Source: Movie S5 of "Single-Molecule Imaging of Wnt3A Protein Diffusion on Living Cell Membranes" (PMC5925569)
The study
The authors label purified mouse Wnt3A with the dye ATTO680, add it at 1-2 nM to living Drosophila cells plated on concanavalin A-coated glass, and image and track single fluorescent spots. They use S2 cells, which lack Frizzled receptors, and S2R+ cells, which express them.

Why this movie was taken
To check the tracking analysis. Left panel, "Simulated Data": computer-generated two-dimensional Brownian diffusers with a set diffusion coefficient, diffraction-limited spot size and signal-to-noise levels matched to experiment; no cells. Right panel, "Data": a real recording, presumably of labelled Wnt3A on S2 cells (cell type not labelled in the frames). Greyscale is fluorescence intensity (simulated on the left). Real imaging used highly inclined, near-TIRF 635 nm illumination and an EMCCD camera at 20-30 ms per frame. The printed clock, in the left panel, runs from 0.00 to 59.86 s; many video frames are repeats. Scale bar 10 µm.

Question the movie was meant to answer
How do the simulated spots compare with the real ones in appearance, number, movement and persistence over time?

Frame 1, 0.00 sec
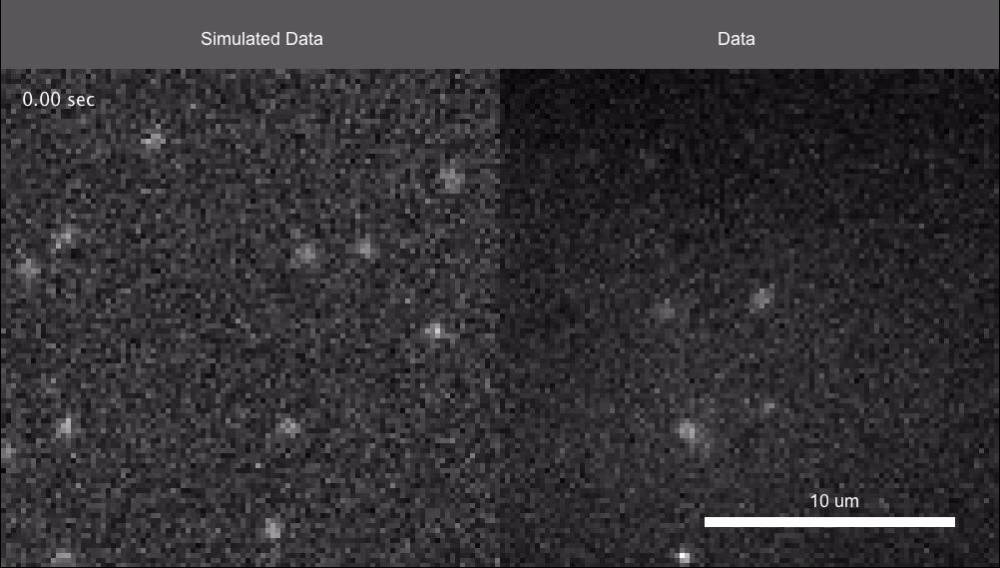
Wnt3A is a secreted signalling protein that carries a covalently attached lipid, so it tends to associate with membranes and carrier proteins rather than staying free in water. In signalling, it binds Frizzled and the co-receptor LRP5/6 (Arrow in flies) and stabilises β-catenin (Armadillo). Heparan sulfate proteoglycans can also hold Wnts at the cell surface. A companion movie shows this same recording and labels the cells S2. They lack Frizzled, so retained Wnt3A has to use lipid, proteoglycan or other non-Frizzled contacts. The experiment follows how ATTO680-Wnt3A moves there; the simulated Brownian diffusers, which have no membrane, binding or cell, test whether the tracking recovers a known mobility.

At time zero, a few Wnt3A particles are already slow enough to form compact spots: about five are clear in the real field, unequal in brightness, against roughly a dozen more similar ones in the simulation. Fast ligand in solution would mostly blur into background. The real haze fades smoothly toward the edges, as an illuminated zone would, and the companion's transmitted-light view places the thick cell body in the dark upper region, with a thin skirt of cell below it. The brighter real spots could carry more dyes, be small Wnt3A clusters or sit nearer the focal plane. One frame cannot show movement or binding lifetime. Distances here follow the printed bar; the companion's bar would make them about 20% shorter.

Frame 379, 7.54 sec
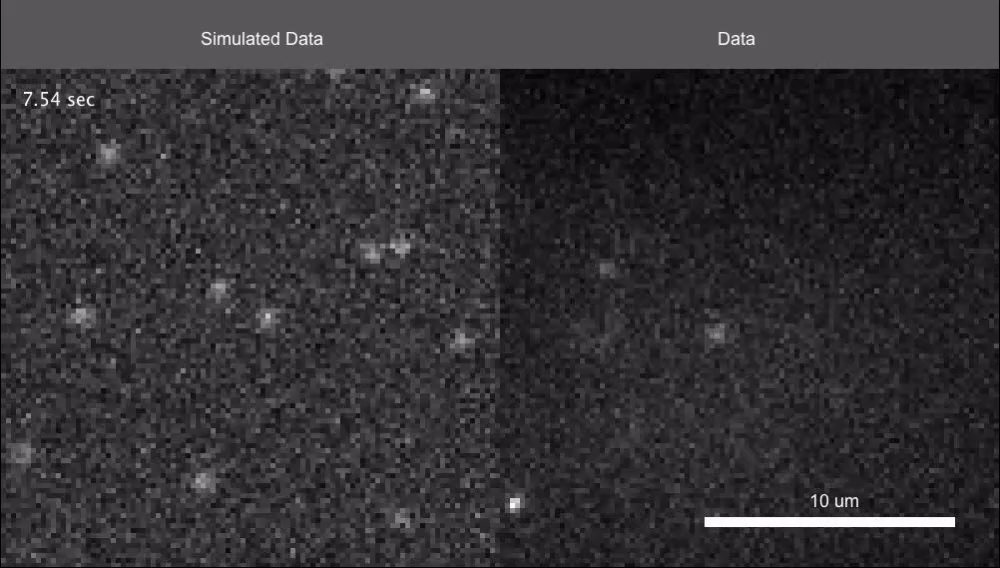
Wnt3A exchanges at the S2 cell surface: each particle stays detectable for a limited time, and others take its place. Over these 7.5 s the real field goes from about five spots to two or three, almost empties near 5 s, then regains several. Bleaching, blinking, unbinding, internalisation or diffusion out of view could each remove a spot, but bleaching alone could not supply new ones. Fresh ligand from the 1-2 nM bath probably lands on the membrane, although particles could also diffuse in from the side or recover from a dark state. Loss is not always quick: one particle in mid-field can be followed from 2.28 to 4.56 s in irregular steps of a few tenths of a micrometre, a diffusion coefficient near 0.4 µm²/s, as expected of ligand held loosely by the membrane.

The simulated diffusers wander and cross paths, but roughly ten remain visible throughout. The simulation therefore resembles the real spots in size and rearrangement, but not in their turnover or unequal brightness. The compact, very bright real spot now near the lower edge may be a slower or multiply labelled particle. Faint real spots also appeared briefly in the darker upper region, so ligand reaches the membrane beneath the cell body too.

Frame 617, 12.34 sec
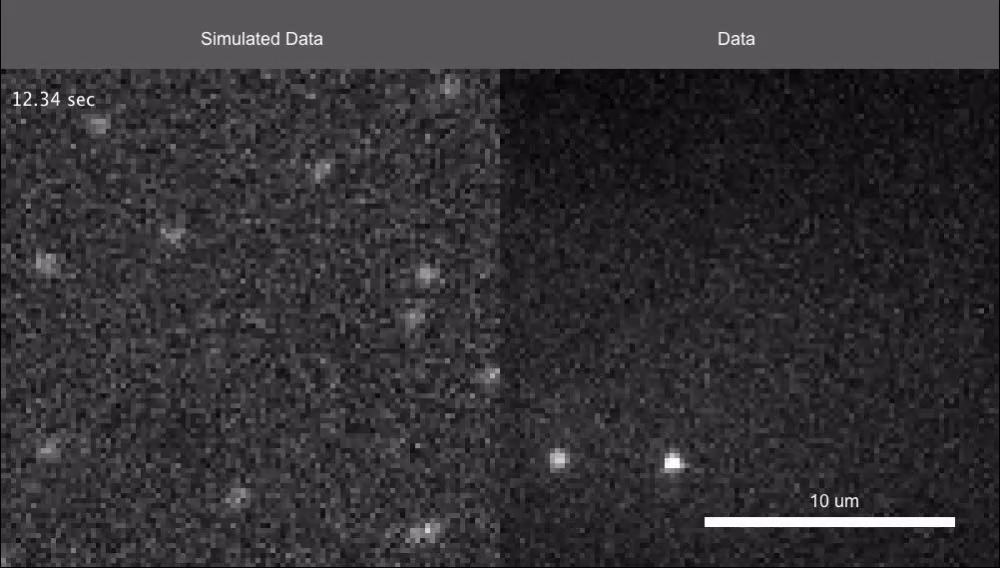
Wnt3A keeps turning over at the S2 surface, and its brightest particles need not be the longest-lived. The very bright particle near the lower edge is gone from its place within about 0.3 s, and by 9.1 s only faint, smeared signals remain, possibly fast or defocused particles. This gives no support to my suggestion that it was a slower particle. A particle at the bottom of the field then holds one place within about 0.1 µm from 9.72 to 10.80 s, goes dark and returns briefly in the same place by 11.4 s; it lies off the cell skirt seen in the companion movie, so it is probably stuck to the glass. Meanwhile a dim particle on the cell wanders for 1.8 s, from 10.44 to 12.24 s, with a diffusion coefficient near 0.9 µm²/s.

By 12.3 s, two intense, compact particles stand about 5 µm apart. Bright mobile particles had appeared in that part of the cell from 11.76 s, and at 12.24 s one lay within 0.6 µm of each final position, so lateral movement could have brought both there. Multiple dyes or small Wnt3A clusters could explain their brightness.

About ten simulated diffusers persist throughout. Two merge into one brighter spot, separate, then merge and separate again without any binding, so overlap alone can mimic a dimer. In the sparse real field, chance overlap is a less likely source of brightness.

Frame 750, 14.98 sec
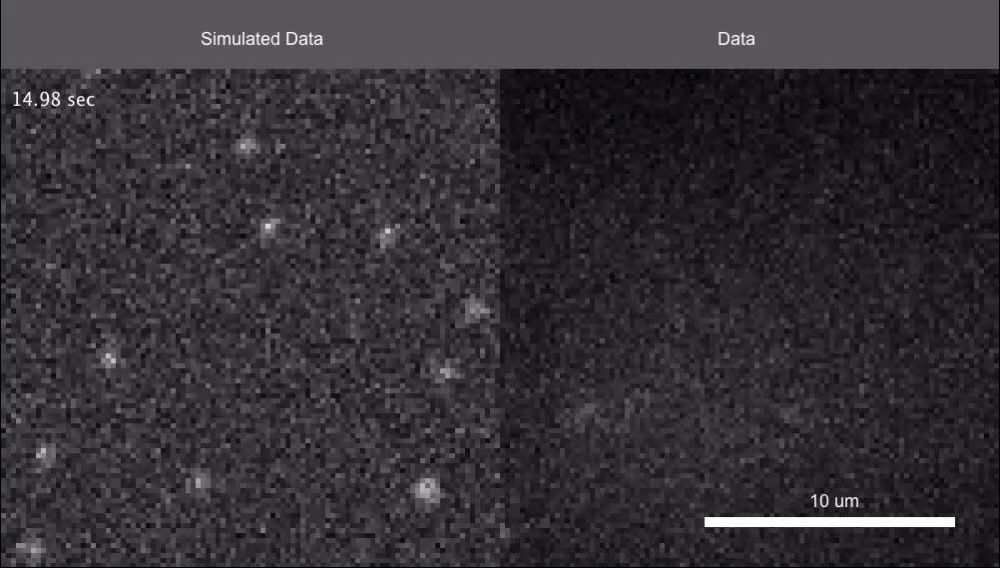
Wnt3A now shows two kinds of behaviour: one particle is held in place while dimmer ones roam. The brighter of the two intense particles, which lies near the margin of the cell skirt, stays within about 0.2 µm of one spot from 12.72 to 14.40 s, while its partner is gone by 12.48 s. Just before, it drifts a few tenths of a micrometre, goes dark at 12.60 s and returns to the same place, so a lost signal need not mean lost ligand. Here, then, the brightest particle does outlast its partner. It may be anchored to a proteoglycan, caught in a confined membrane patch or stuck to the coated glass. Staying still also keeps its light compact, which could explain part of its brightness without a cluster.

A dimmer particle farther in on the cell can be followed from 12.48 to 13.92 s, moving about 0.4 µm per 0.12 s, a diffusion coefficient near 0.4 µm²/s, as expected for loosely held, laterally mobile ligand. The anchored particle vanishes by 14.52 s, through release or bleaching, and by 14.98 s only faint smears remain, perhaps fast or defocused Wnt3A.

The simulated diffusers all keep moving and roughly ten persist, with pairs briefly merging. They resemble the mobile real particles, but reproduce neither the immobile one nor the turnover.

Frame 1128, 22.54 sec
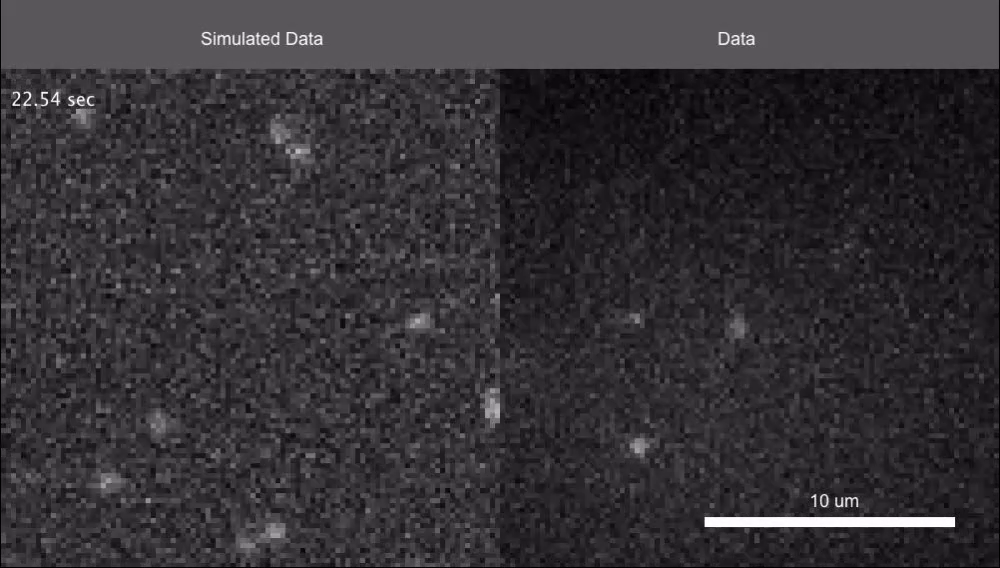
Wnt3A continues to visit the S2 surface only briefly, and arrivals and losses fluctuate strongly. After the near-empty field at 14.98 s, one bright and one dimmer particle are present by 16.18 s. About five are clear at 18.70 s, none is evident at 20.02 s, and three clear ones are back by 22.54 s.

The five are not lost on one schedule. Most drop out within a few tenths of a second, while one well inside the cell can be followed from 18.48 to 19.92 s, wandering with a diffusion coefficient near 0.5 µm²/s before it too vanishes. It was many micrometres from the field's edge, so slow lateral diffusion is unlikely to have removed it. Release into the medium, bleaching or blinking fits better; the background haze hardly changes, which gives a focus shift no support. The recovery again points to fresh ligand landing from solution.

Brief capture also occurs: a very bright particle near the side edge stays within a few hundredths of a micrometre from 16.56 to 17.04 s, then disappears. The simulated diffusers, some pairing briefly, still number roughly nine to twelve, having no unbinding to remove them.

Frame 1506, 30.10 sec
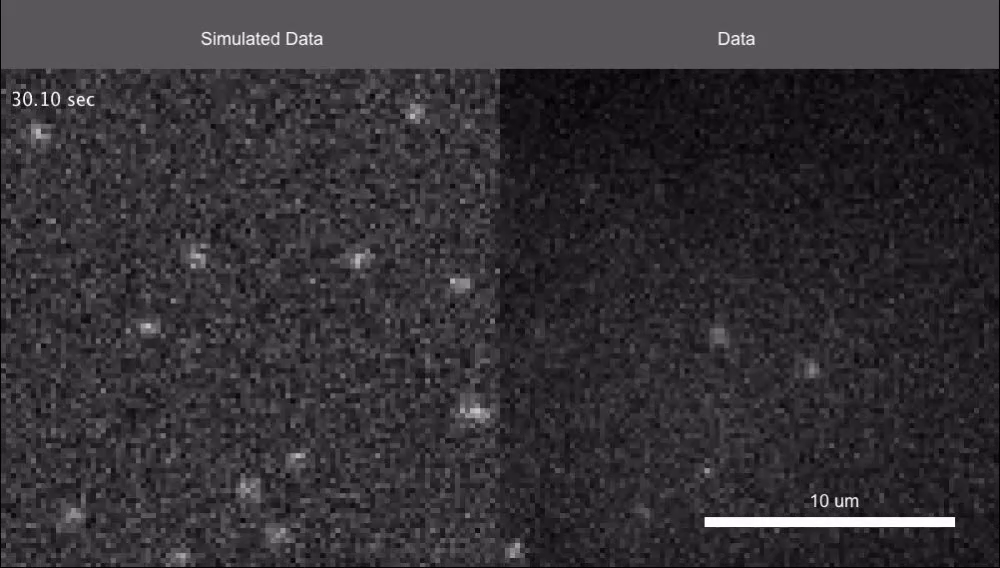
Wnt3A remains mobile while it is retained, and some particles stay longer than most. Sampled every 0.12 s, one in the middle of the cell can be followed from 23.76 to 25.56 s with a diffusion coefficient near 0.2 µm²/s, while another, lower down near the cell margin, wanders from 24.00 to 25.44 s at about 0.4 µm²/s. A third covers about 2 µm between 23.16 and 24.36 s. These separate tracks show several ligands side by side, each moving as expected for loosely membrane-held protein.

By 27.58 s the interior has almost emptied, with only a very bright particle near the side edge. The interior particles were lost well away from the field's edge, again favouring release or a dye going dark over slow lateral escape. A vertical smear at 28.78 s could be fast ligand near the surface or overlapping particles. By 30.10 s two clear interior spots, one near a lower corner and fainter ones are present, so supply continues.

Simulated diffusers rise from about nine to twelve as some wander in across the edge, showing that count fluctuations alone do not demonstrate binding. The real interior losses are stronger evidence for turnover.

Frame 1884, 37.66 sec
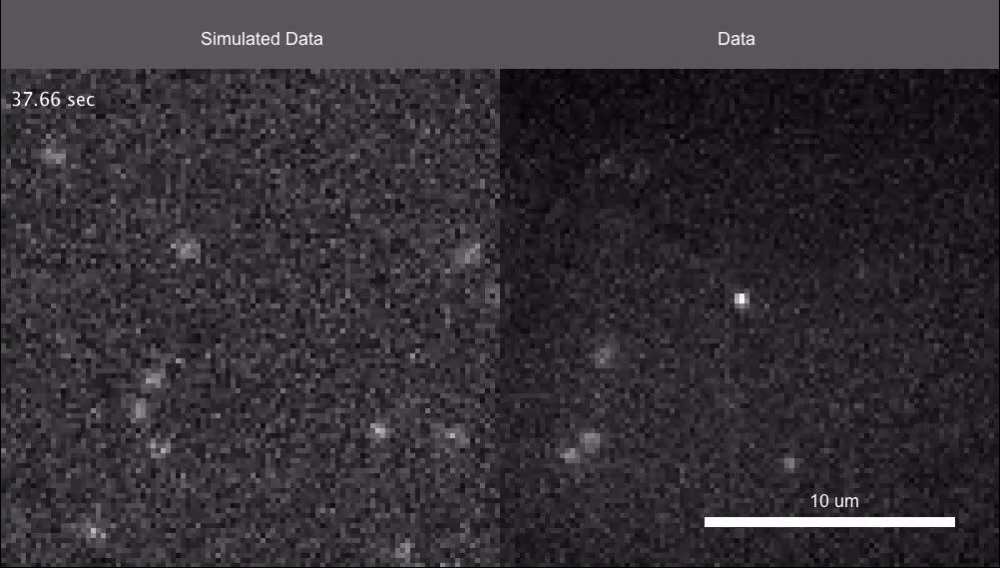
Wnt3A is now clearly held in place at three sites while other particles come and go around them. One bright particle near the middle of the real field appears by 30.36 s and keeps its place within about 0.2 µm to 37.66 s. A second, beneath the thick cell body in the darker upper region, holds from 32.40 to 37.56 s apart from a dark gap near 35.5 s. A third, much dimmer, sits near the scale bar at the visible cell margin from 31.80 s onward. At a few tenths of a µm²/s, each would have wandered micrometres. Tight proteoglycan binding, membrane confinement or sticking to the glass could explain this; Frizzled is not available on S2 cells.

The central signal drops in one step to about half at 33.5 s, is dark at 34.4 to 34.6 s, then returns to full brightness in the same place. That favours a ligand or small cluster with at least two dyes, one or both blinking; rapid replacement at one sticky site is also possible. Dimmer particles pass beside the central one without staying.

Since labels can last 5 to 7 s here, bleaching less easily explains losses within a second, favouring release, unless the anchored particles carry several dyes. The roughly ten simulated diffusers keep wandering, none pinned.

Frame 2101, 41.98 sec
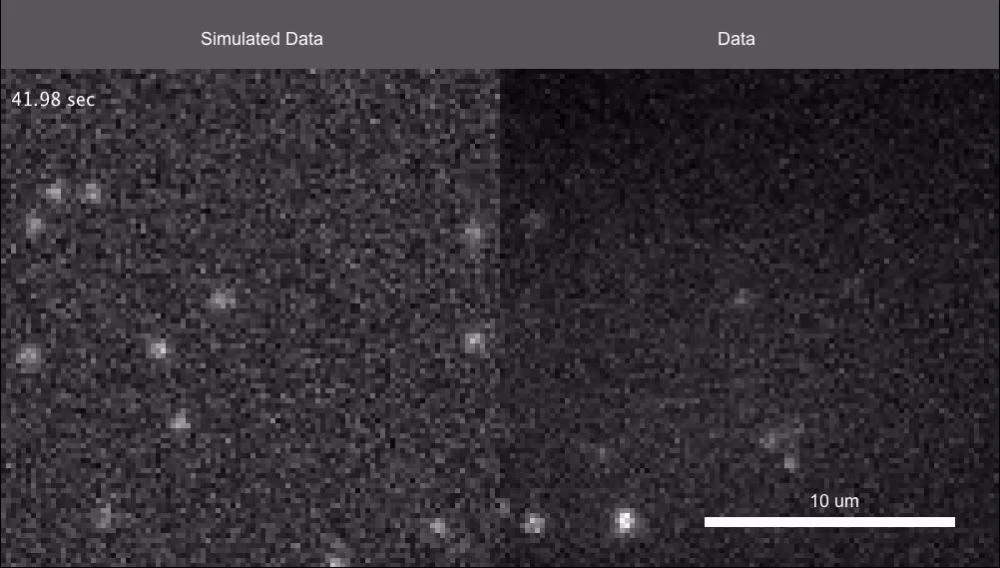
Wnt3A anchoring and rapid exchange now run side by side. The central particle keeps its place and full brightness until 41.04 s, more than 10 s in all, then falls in one step to about a third and remains at the same spot through 41.98 s. A stepwise drop without movement fits an anchored particle that carried several dyes and lost most of them, though replacement by a dimmer Wnt3A at the same sticky site remains possible.

The much dimmer particle at the cell margin near the scale bar also stays put, now for about 10 s, so anchoring does not require a bright, possibly clustered ligand. If it bears one dye, bleaching is slow, and release better explains the losses around it. The site beneath the cell body that emptied at about 37.7 s is occupied again from 39.0 to 40.7 s, within about 0.1 µm of the earlier position: one ligand blinking, or a sticky patch that catches another.

Elsewhere, four clear particles at 39.12 s give way to faint streaks by 39.82 s, then two intense ones, one of which stays put from 40.56 to 41.04 s. A streak about 3 µm long may record ligand passing near the surface almost as fast as in solution. The roughly ten simulated diffusers overlap, separate and persist.

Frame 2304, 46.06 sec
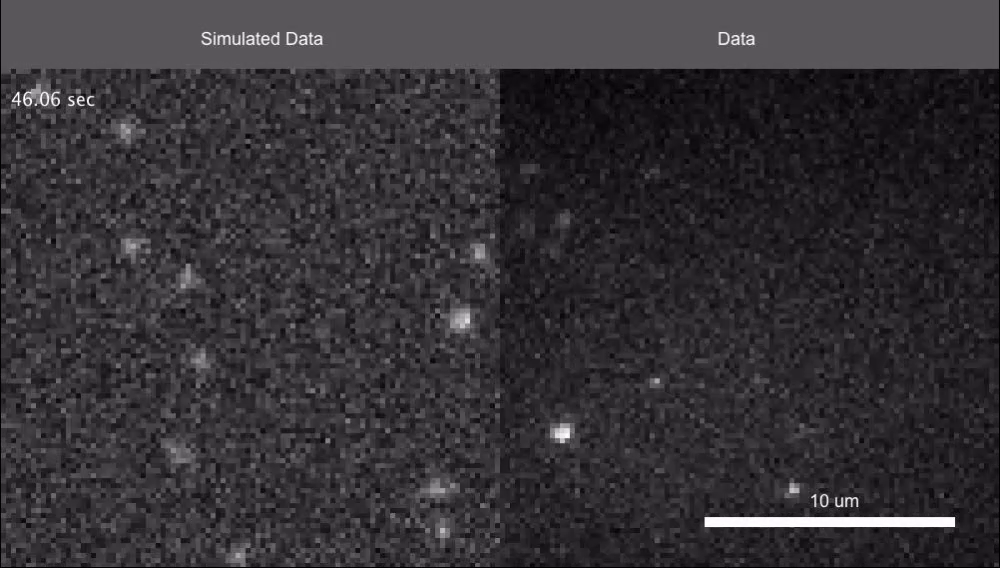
Wnt3A shows here that a bright particle need not be an anchored one. Near the lower cell margin, a very intense particle wanders from 41.98 to about 42.5 s. Another, gathering brightness about 2 µm away by 42.72 s, can then be followed to 44.40 s in irregular steps of roughly 0.1 to 0.9 µm per 0.12 s. Its diffusion coefficient is near 0.4 µm²/s, like that of dimmer mobile ligand, so its brightness does not mark a slower state. It is gone by 44.52 s, when a different bright particle appears more than 3 µm away, too far for such mobility; that one scarcely moves until 44.76 s and is absent by 44.88 s. All this happens well inside the field, so these ligands probably left the surface or went dark. An equally bright one from 45.84 s is more likely a new arrival than a return.

The dim anchored particle near the scale bar holds until 44.88 s, about 13 s in all, drops in a single step and flashes once more in place at 45.48 s. A spot about 1 µm away at 46.06 s may be that ligand released, or a replacement. The central site has been empty since about 42.7 s.

The roughly ten simulated diffusers persist, matching the wandering but not the turnover or pinning.

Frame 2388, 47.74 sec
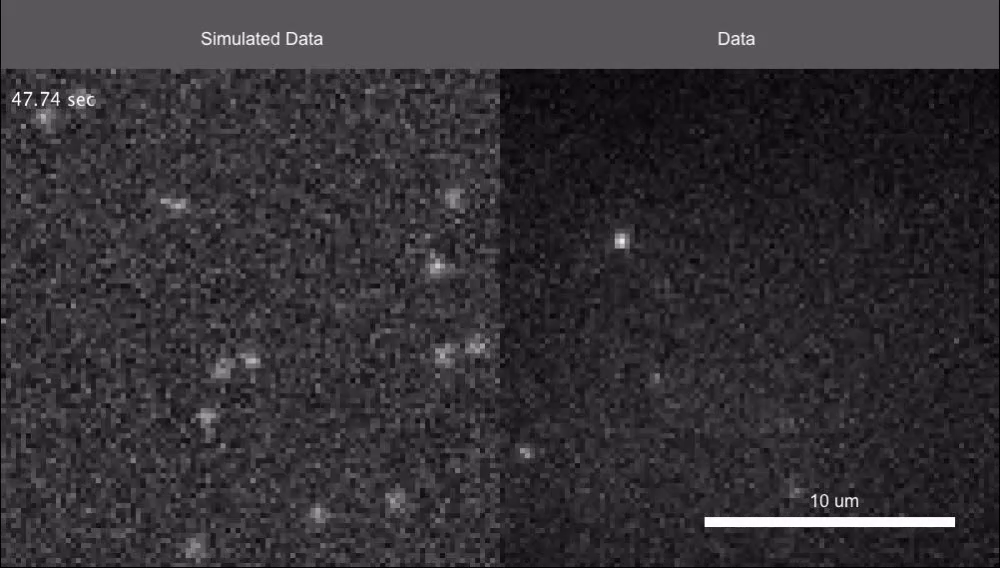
Wnt3A repeatedly occupies one small site near the scale bar, so the disappearance of its signal need not mean permanent release. A particle is there at 46.06 and 46.30 s, is not evident at 46.54 s, returns dimly, brightens sharply at 47.50 s and is faint again by 47.74 s, always within about 0.1-0.2 µm. In the companion's transmitted-light view this place lies about 1 µm beyond the visible cell margin, and mobile ligand does not venture there, so sticking to the coated glass is the likeliest cause. One stuck ligand may be blinking or changing height, or successive ligands may be binding the same patch. It need not have come from the earlier anchor.

In the darker upper region, beneath the cell body, an intense particle appears by 46.90 s and stays put through 47.74 s; a dimmer, mobile one nearby just before may have been captured.

The very bright lower signal shifts about 2 µm by 46.30 s, vanishes, then reappears near its last position at 46.68 s and lasts to 46.90 s before vanishing again, so blinking may inflate apparent turnover.

The roughly ten simulated diffusers persist; a bright one resolves into two neighbours, confirming overlap.

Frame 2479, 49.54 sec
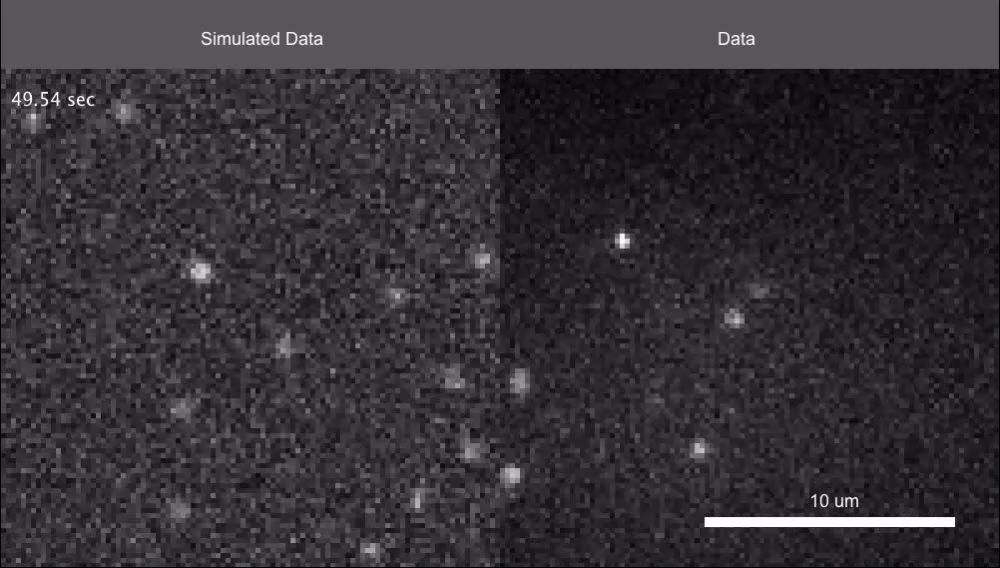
Wnt3A turns over around one particle that stays held. The intense particle in the darker upper region remains sharp and within about 0.2 µm through 49.54 s, over 2.6 s in all. Tight proteoglycan binding, membrane confinement or sticking to the glass remain possible.

Nearby, four bright particles at 47.98 s give way to two, then three by 48.58 s. All three are gone from view by 48.94 s, leaving only faint signals elsewhere, while the anchored particle stays equally crisp. It serves as an internal control: a focus shift or illumination dip across the field is an unlikely cause, so these ligands probably left, went dark or moved too fast to form clear spots. Around five other particles are visible by 49.54 s, consistent with fresh landings, although lateral movement and blinking could contribute.

About ten to twelve simulated diffusers persist, and two close neighbours apparently overlap into one brighter spot at 49.54 s. None is pinned like the anchored Wnt3A.

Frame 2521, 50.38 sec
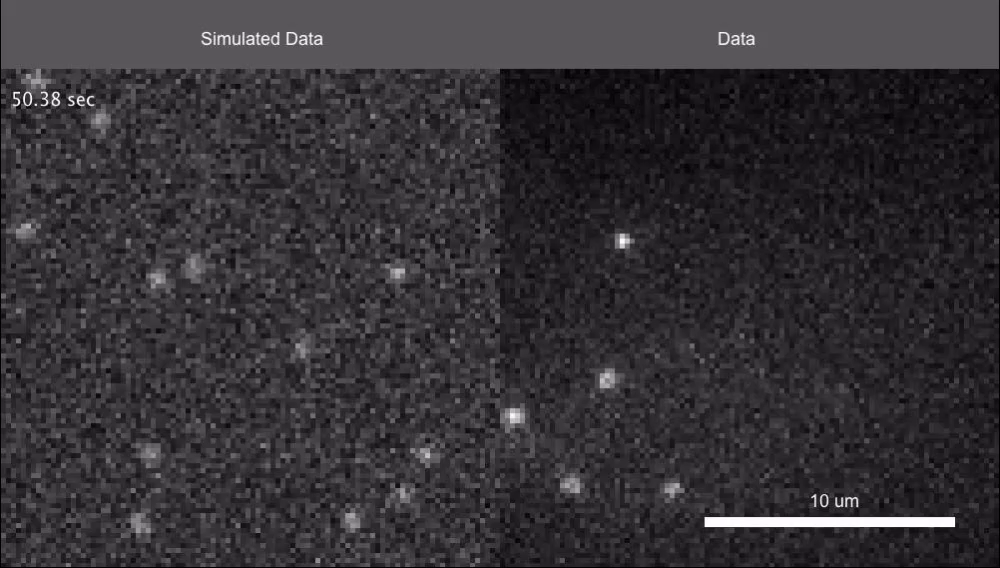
Wnt3A can stay visible while wandering: sampled about every 0.12 s, one particle left of the scale bar can be followed plausibly throughout these 0.84 s. It takes irregular steps of about 0.4 to 1 µm and ends roughly 2 µm away. If it is one particle, its diffusion coefficient is near 0.7 µm²/s, better supported than my earlier estimates and consistent with loose membrane contact. The anchored Wnt3A in the darker upper region stays put, now for about 3.5 s, when such mobility would have carried it roughly 3 µm.

Other ligands exchange faster. A bright particle near the lower side edge is gone within 0.12 s, through release, darkening or escape across the nearby edge. Diffuse light low in the field precedes a compact spot by 50.38 s, possibly fast Wnt3A settling on the surface.

Among roughly ten simulated diffusers, the bright spot from 49.54 s separates into two, confirming overlap; their wandering resembles the tracked ligand.

